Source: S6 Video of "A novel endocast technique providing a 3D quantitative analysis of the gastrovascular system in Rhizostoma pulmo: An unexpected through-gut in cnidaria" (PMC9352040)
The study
The authors map the canals of the umbrella and of the manubrium (the hanging part that carries the oral arms) using resin casts, X-ray microtomography and dye injections, and use dyes in living tissue to follow how fluid circulates.

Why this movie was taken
Whole adults are too opaque to see through, so a single oral arm was cut from an adult (27 cm apparent diameter) below the scapulae and kept alive. Neutral red solution was released on the cut surface, at the top of the picture. Each oral arm has three wings with frilled margins: the internal wing is on the left, the external ones are on the right. Red is the dye, whether inside the canals, on the tissue surface or in the surrounding water; there is no other marker. Single view, colour video; the methods describe a stereomicroscope with a Canon G16 camera. No clock or scale bar is visible in the frames supplied; frame interval and playback speed are not stated.

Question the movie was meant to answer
Does dye released at the cut surface enter the canals of the oral arm, and if so, where does it go and in which direction?

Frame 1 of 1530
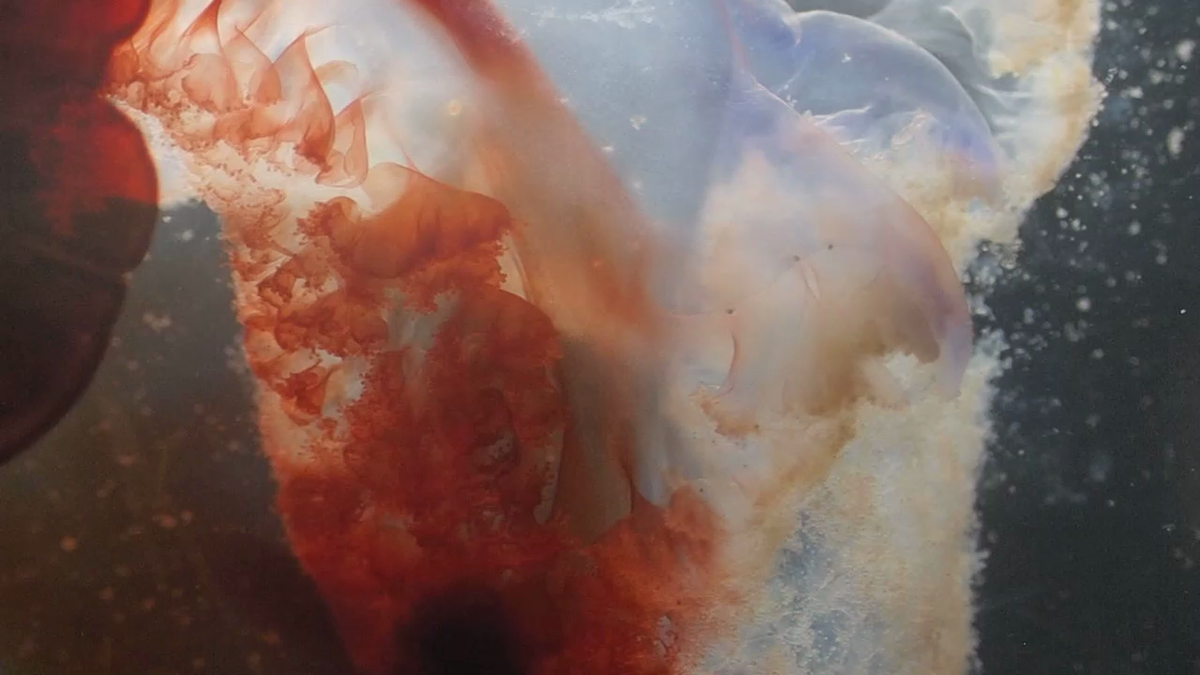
This is an excised oral arm of *Rhizostoma pulmo*, a jellyfish with no single central mouth. In rhizostomes the frilled wing margins carry many tiny openings and short digitate tentacles that take in small prey. Branching canals lined with gastrodermis run through the clear, gelatinous mesoglea and connect these openings to the stomach. Gastrodermal cilia are thought to drive much of the flow, so currents could persist without the bell's pumping. Releasing neutral red at the cut canal end tests whether fluid enters from the stomach side and travels out toward the frills, a direction that simple inward feeding flow would not predict.

Labelling is already under way, so this frame cannot show how the dye first entered. The internal wing is heavily marked among its folds and frills, whereas the external wings are largely free of dye. A pale dye band descends obliquely from the cut end toward the middle of the arm, and concentrated dye already fills its upper end, stopping at a distinct edge; the band probably follows a canal, but could lie on the surface. Smooth-edged dye also lies in the water beside the internal wing, so some of the staining there may come from outside. Neutral red can also enter living cells, so colour alone does not prove canal filling. Direction needs motion, which one frame cannot give.

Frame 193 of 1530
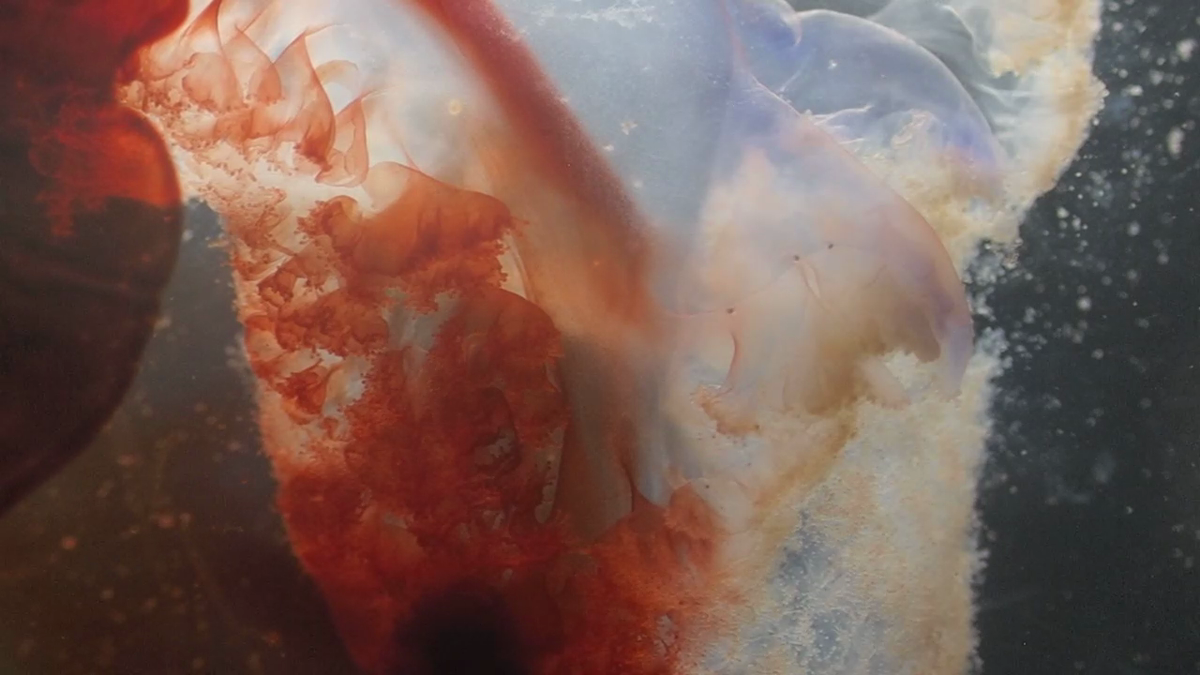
Fluid is running through the oral arm from the cut end toward the frills, and a fresh pulse of neutral red now shows it. The dark front that already sat in the upper canal advances most of the way to the canal's lower end, against a pale band already there. This strengthens the canal reading: the dye keeps a straight outer border with the clear mesoglea and barely spreads sideways, as expected if gastrodermis lines a channel. Such directed travel is too orderly for diffusion alone. Gastrodermal cilia probably help drive it, since the bell is gone, though pressure from the dye release or the weight of dense dye could contribute.

The dark stream keeps to the outer side of the band, where colour roughly doubles, while in the upper canal the inner side stays as pale as before. That suggests two lanes, and other work describes true hemi-canals in the oral arms of this species, with outflow in the outermost part of the canal (PMC12617847). The internal wing's staining is essentially unchanged, so this pulse has not visibly reached its frills, and the external wings remain largely unlabelled.

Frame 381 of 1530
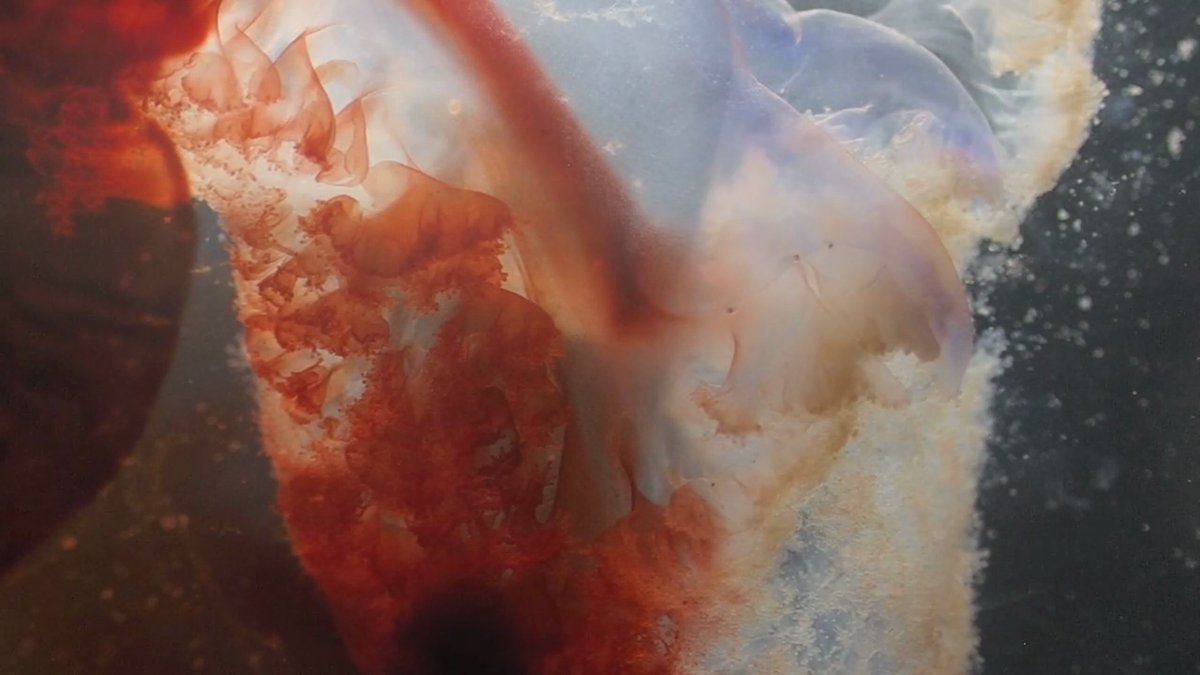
The canal is now delivering fluid sideways toward the external wings, the first labelling on that side to come from within the arm. The neutral red front reaches the lower end of the oblique band and darkens there. A shoulder of dye then bulges outward, and a tapering stream follows a fine line, faintly tinted beforehand, into the base of an external wing. A softer haze widens around it, probably dye in deeper branches blurred by overlying mesoglea.

This turn suggests a branch point. The external water cloud is also advancing, both tipward and toward the internal wing, but as one smooth front, quite unlike the narrow stream that turns inside the arm. If the arm lies flat under the microscope, the picture plane is horizontal and simple sinking would not carry dye along it. Ciliary beating by the gastrodermis or residual pressure remain possible drivers, and the canal layout would set the route. Tissue directly below the bend stays nearly clear, so any continuation toward the arm tip is not yet filled or lies too deep to see. The external frills show no clear new labelling.

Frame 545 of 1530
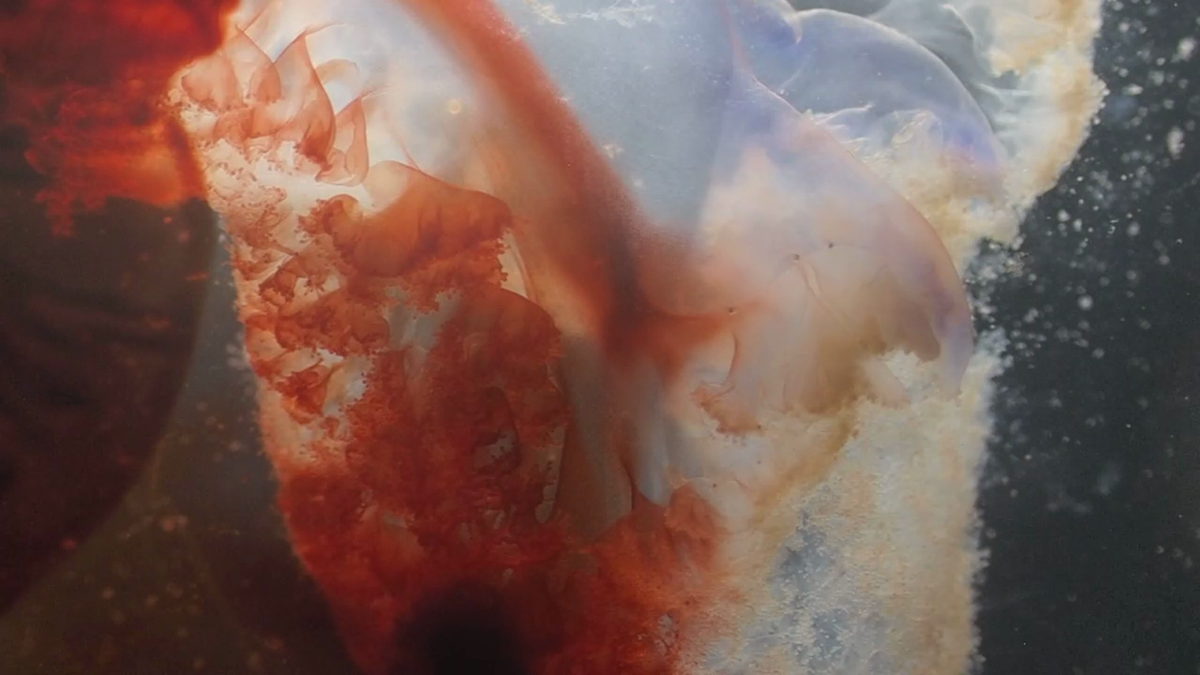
The branch toward the external wings is filling, and fluid is also starting to move on toward the arm tip. The neutral red stream at the bend darkens steadily, its tip creeps further into the base of the external wing, and dye spreads below the fine line into a broad wedge. The line stays a crisp upper border while the lower edge is diffuse, suggesting a canal wall above and a wide lumen or several finer branches below; dense dye settling within the lumen could add to this.

A faint tint now extends just below the bend, where tissue was nearly clear, so a continuation toward the tip probably exists. The tip advances only modestly while the branch broadens, as expected when flow divides into a larger total cross-section.

Upstream, the oblique canal lightens near the cut, so the concentrated pulse is probably moving on, followed by more dilute fluid. The external frills still show no clear labelling, so outflow there is not demonstrated.

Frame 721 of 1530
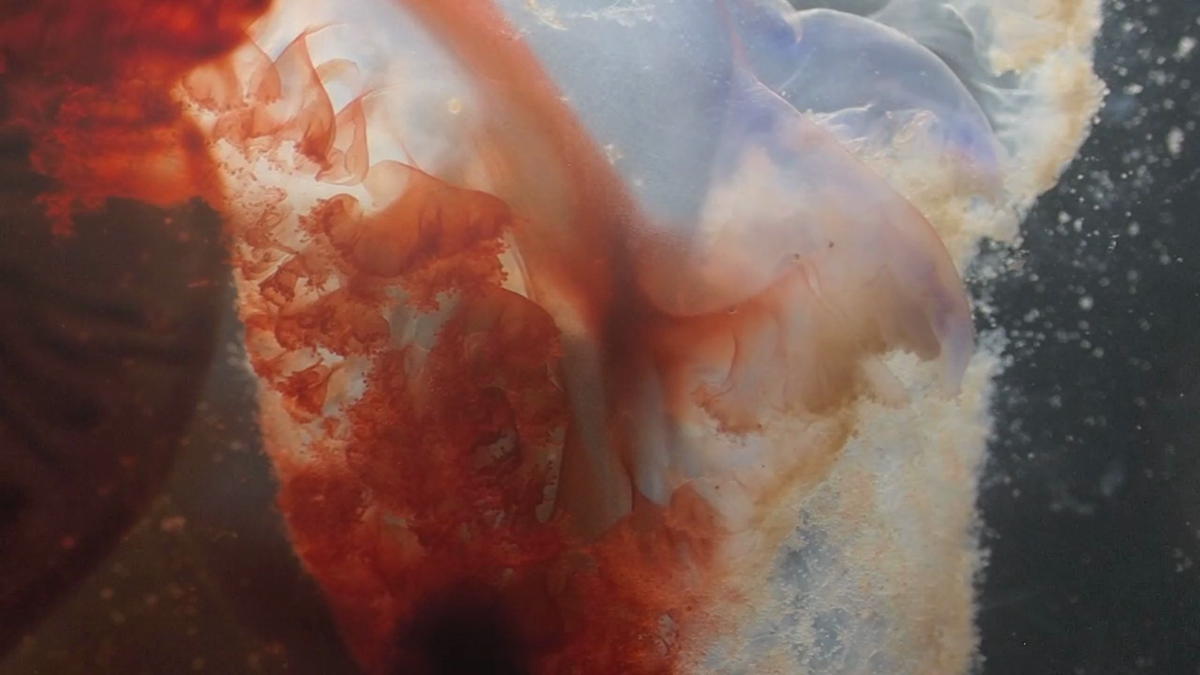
The oral arm now distributes fluid along both routes from the branch point. Neutral red advances steadily along the fine line into the external wing, and its leading end curves slightly back toward the cut end along a fold. Dense dye simply settling toward the arm tip would not take that course, which favours canal-guided flow driven by gastrodermal cilia, residual pressure or both. Below the line, the wedge deepens in colour and faint streaks reach toward the inner folds of the wing, probably finer canals filling.

Tissue below the bend also darkens and the tint lengthens toward the arm tip, strengthening the case for a distal continuation. The oblique canal, meanwhile, is being washed through: the rear of the dark pulse travels away from the cut, so the outer lane fades to the pale tint of the inner one. In the upper canal the inner lane gains no colour as this happens, so the dye is leaving downstream rather than mixing across, which supports two separate lanes there. The rear moves at roughly two thirds of the speed of the earlier front, so the flow has slowed only moderately since the pulse entered.

The outer frills of the external wings show no clear new labelling, so dye is reaching the wing interior without demonstrated release at its openings.

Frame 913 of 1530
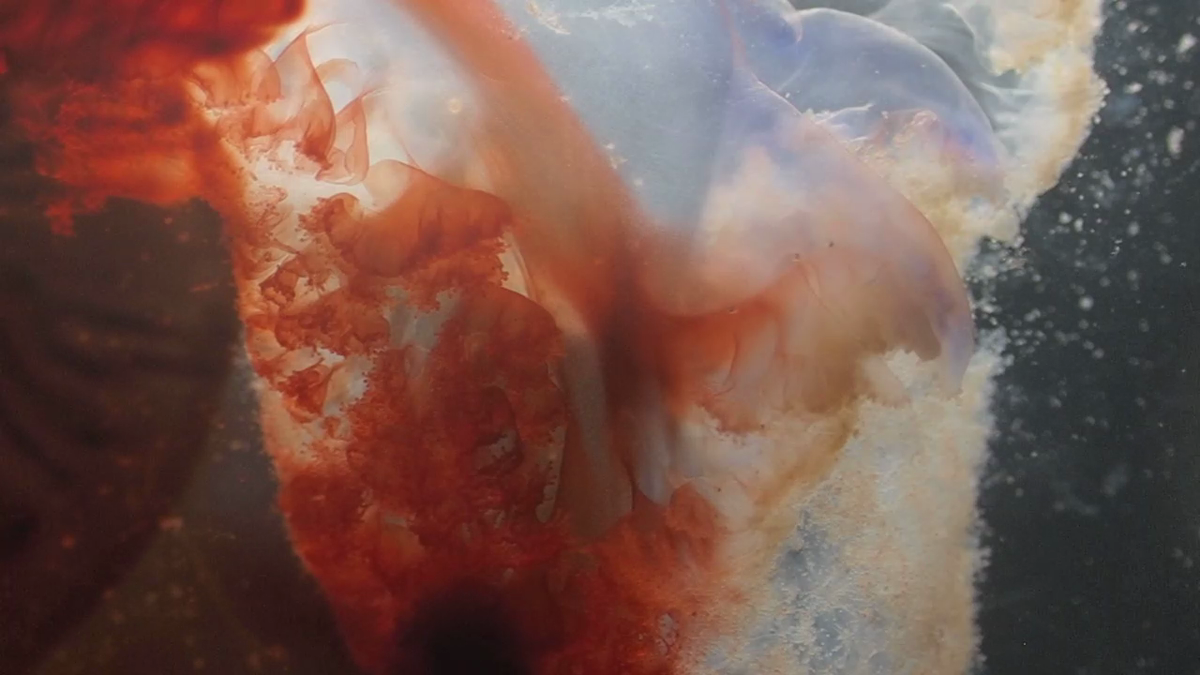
The external-wing branch is filling its smaller side channels while its front keeps pushing outward. Neutral red deepens along the fine line and in the wedge beneath it, and a short prong leaving the line toward the frilled margin becomes darker and easier to follow. A fainter leading edge runs on along the curved fold at about the pace of the previous interval. Dye also appears for the first time beside the frills of the upper external wing, joined to the main branch by a weak, diffuse tint, so one supply may serve both.

The continuation below the bend also darkens and broadens toward the arm tip, so both routes are still receiving dye. The source is now the last of the pulse: its rear edge keeps moving down the oblique canal toward the bend, and paler fluid replaces it in the outer lane.

No plume leaves the external frills, so outflow through their openings remains undemonstrated. Some deepening could also be neutral red accumulating in gastrodermal cells, so darker colour does not necessarily mean faster flow. On the other side, the dyed water has spread against the upper internal wing and begins to veil its frills, so colour there no longer reports tissue labelling alone.

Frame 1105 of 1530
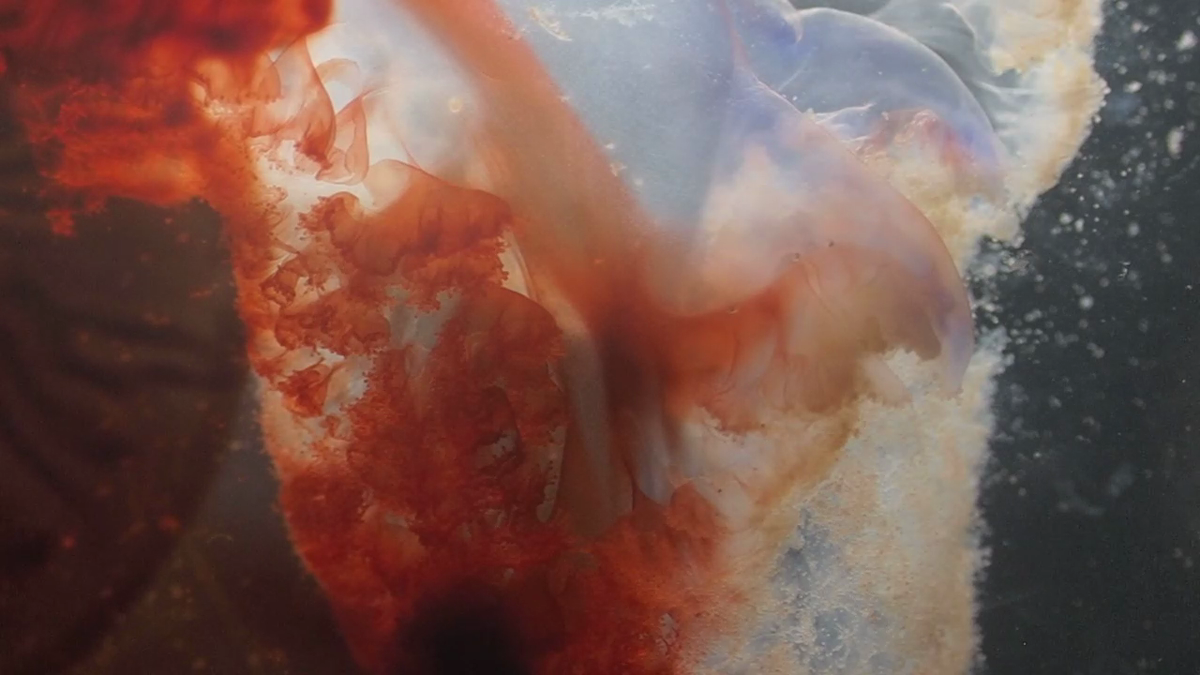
The external wing keeps taking up fluid from the branch, but the inflow is slowing. Neutral red along the fine line darkens a little more, its leading end creeps along the fold toward the frilled margin more slowly than before, and the tissue around it takes on a more even tint. That fits finer canals filling behind a decelerating front, although uptake by gastrodermal cells or spread into the mesoglea would also soften the pattern.

The oblique canal carries no new dark pulse, and its lower part goes on clearing toward the bend, so the fluid now arriving from the cut is more dilute. The route toward the tip still gains a little colour. The label near the frills of the upper external wing becomes clearly stronger, and a faint continuous tint now joins it to the main branch. The tint appears in roughly outward order, so a shallow or deep side branch is a likely supply, though the route is too blurred to trace as a single canal.

The internal wing's centre is unchanged, but dyed water spreads further over its upper frills; that movement lies outside the arm and says nothing certain about canal flow. No plume leaves the external frills.

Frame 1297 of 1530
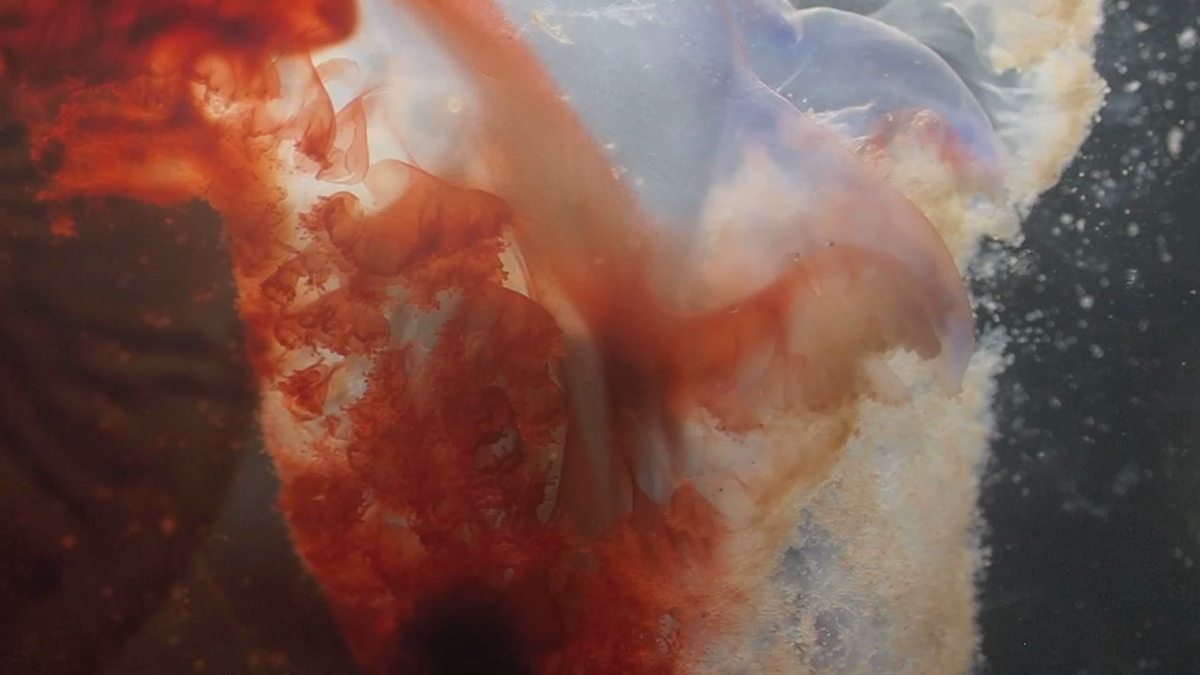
The external wing is still filling slowly along the same route. Neutral red deepens a little along the curved fold beyond the fine line, and its leading edge creeps toward the frilled margin, so the wing's interior has not fully stalled. Near the cut, the oblique canal becomes slightly redder in one small step and then holds, perhaps a little more concentrated dye entering, but no front travels down from it. Paler fluid has meanwhile reached the bend itself.

The label near the frills of the upper external wing strengthens again, together with the faint tint between it and the main branch, which favours supply from within the arm over uptake from clear water. A purplish tint also appears in one gap among the lower external frills, toward the arm tip. It could be dye arriving through the tipward canals, dye released between the frills, or dyed water lying behind the arm; nothing in its movement separates these.

The tipward continuation gains only a trace of colour and the centre of the internal wing is unchanged, while dyed water covers more of its upper frills. No directed plume leaves the external frills, so this interval supports delivery toward the margin but not discharge through its openings.

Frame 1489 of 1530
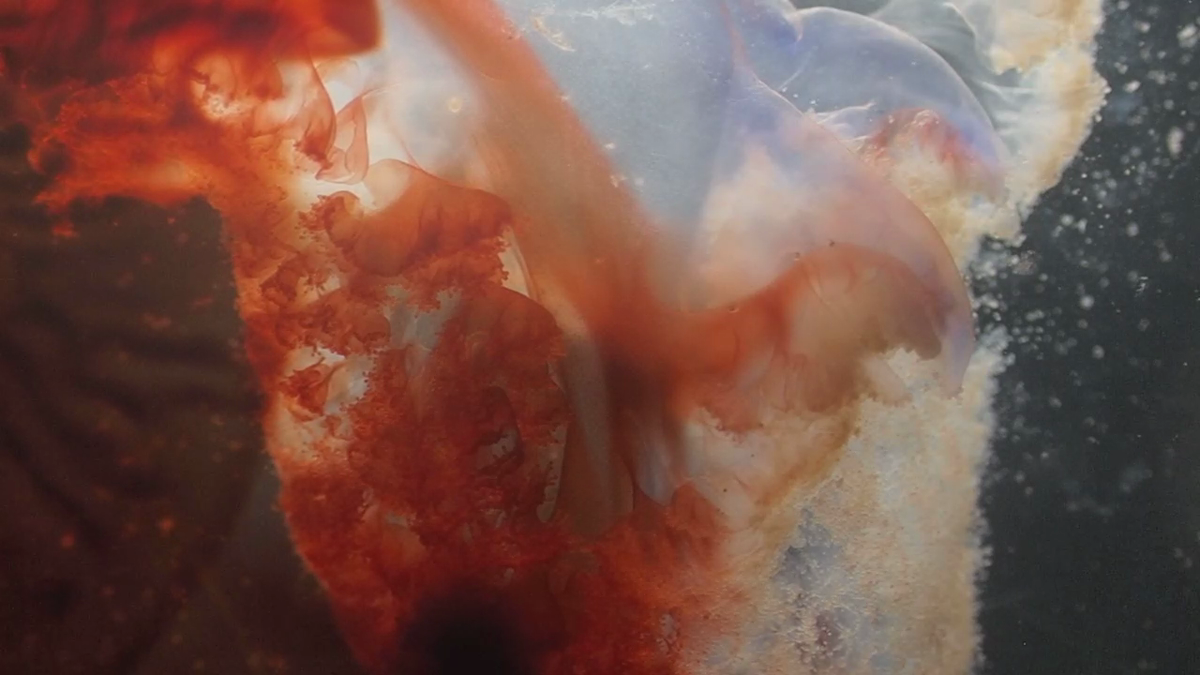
The oral arm nears a steady state, with slow gains at its margins and no new route opening. Neutral red in the oblique canal near the cut holds level along its outer side, so no renewed supply is evident. In the external wing, the curved fold gains some colour while its leading edge barely moves, so slow canal filling and dye uptake by gastrodermal cells are hard to separate. The bend lightens slightly as more dilute fluid follows the pulse, yet the tipward continuation below it still darkens a little, as expected if the dye is passing on toward the tip. The label beside the upper external frills and the tint in the gap among the lower ones also strengthen slightly.

The movie supports canal-guided flow from the cut toward the external wing, and probably toward the tip. It shows no directed discharge through the external frills and cannot by itself separate ciliary drive from release pressure or the weight of the dye. The internal wing remains ambiguous because dyed water now overlies part of its frills.

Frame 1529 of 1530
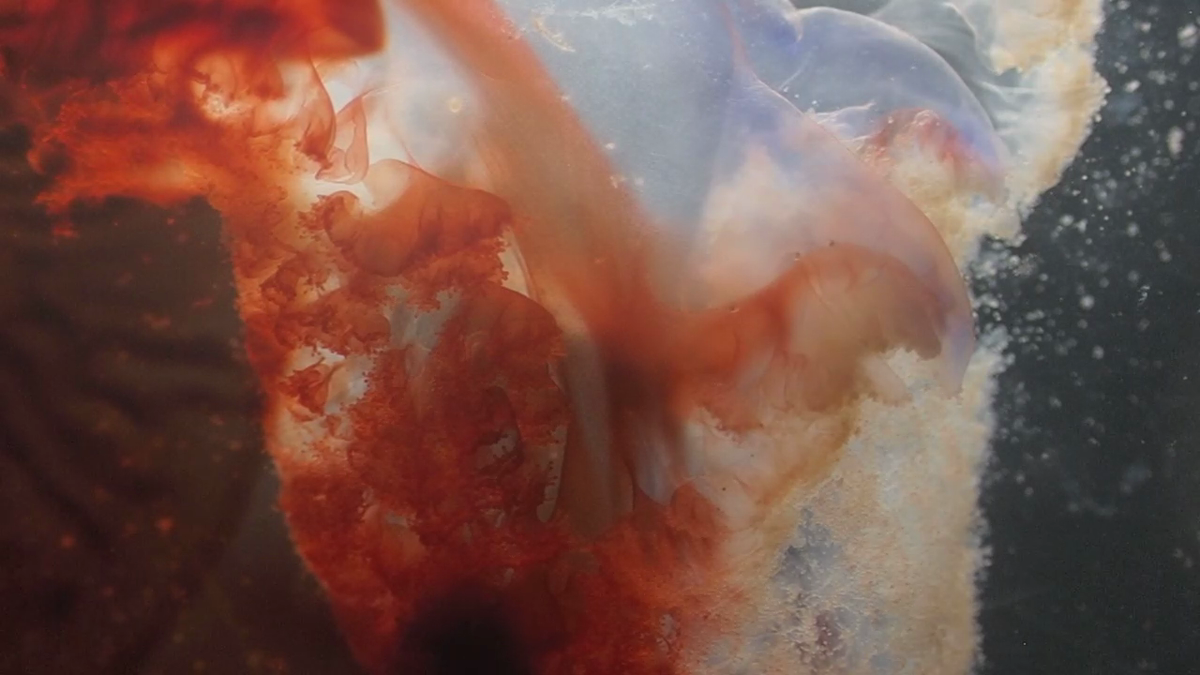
The oral arm's canals show no resolvable change over this short final interval. Neutral red keeps the same pattern in the oblique canal, at the bend, along the curved fold of the external wing and toward the arm tip, and no plume leaves the external frills. Only the dyed water over the upper internal wing still edges forward, outside the arm.

A static pattern does not mean the fluid has stopped. Once a canal holds evenly dyed fluid, gastrodermal cilia could keep moving it without altering the colour, and dye retained in the lining cells would look the same. Only the earlier moving fronts show direction.

Those fronts answer the question in part. Dye released at the cut travelled outward through the arm and turned into an external wing, so this route can carry fluid away from the stomach side. Whether it leaves through the frill openings, and what drives it, stays open.

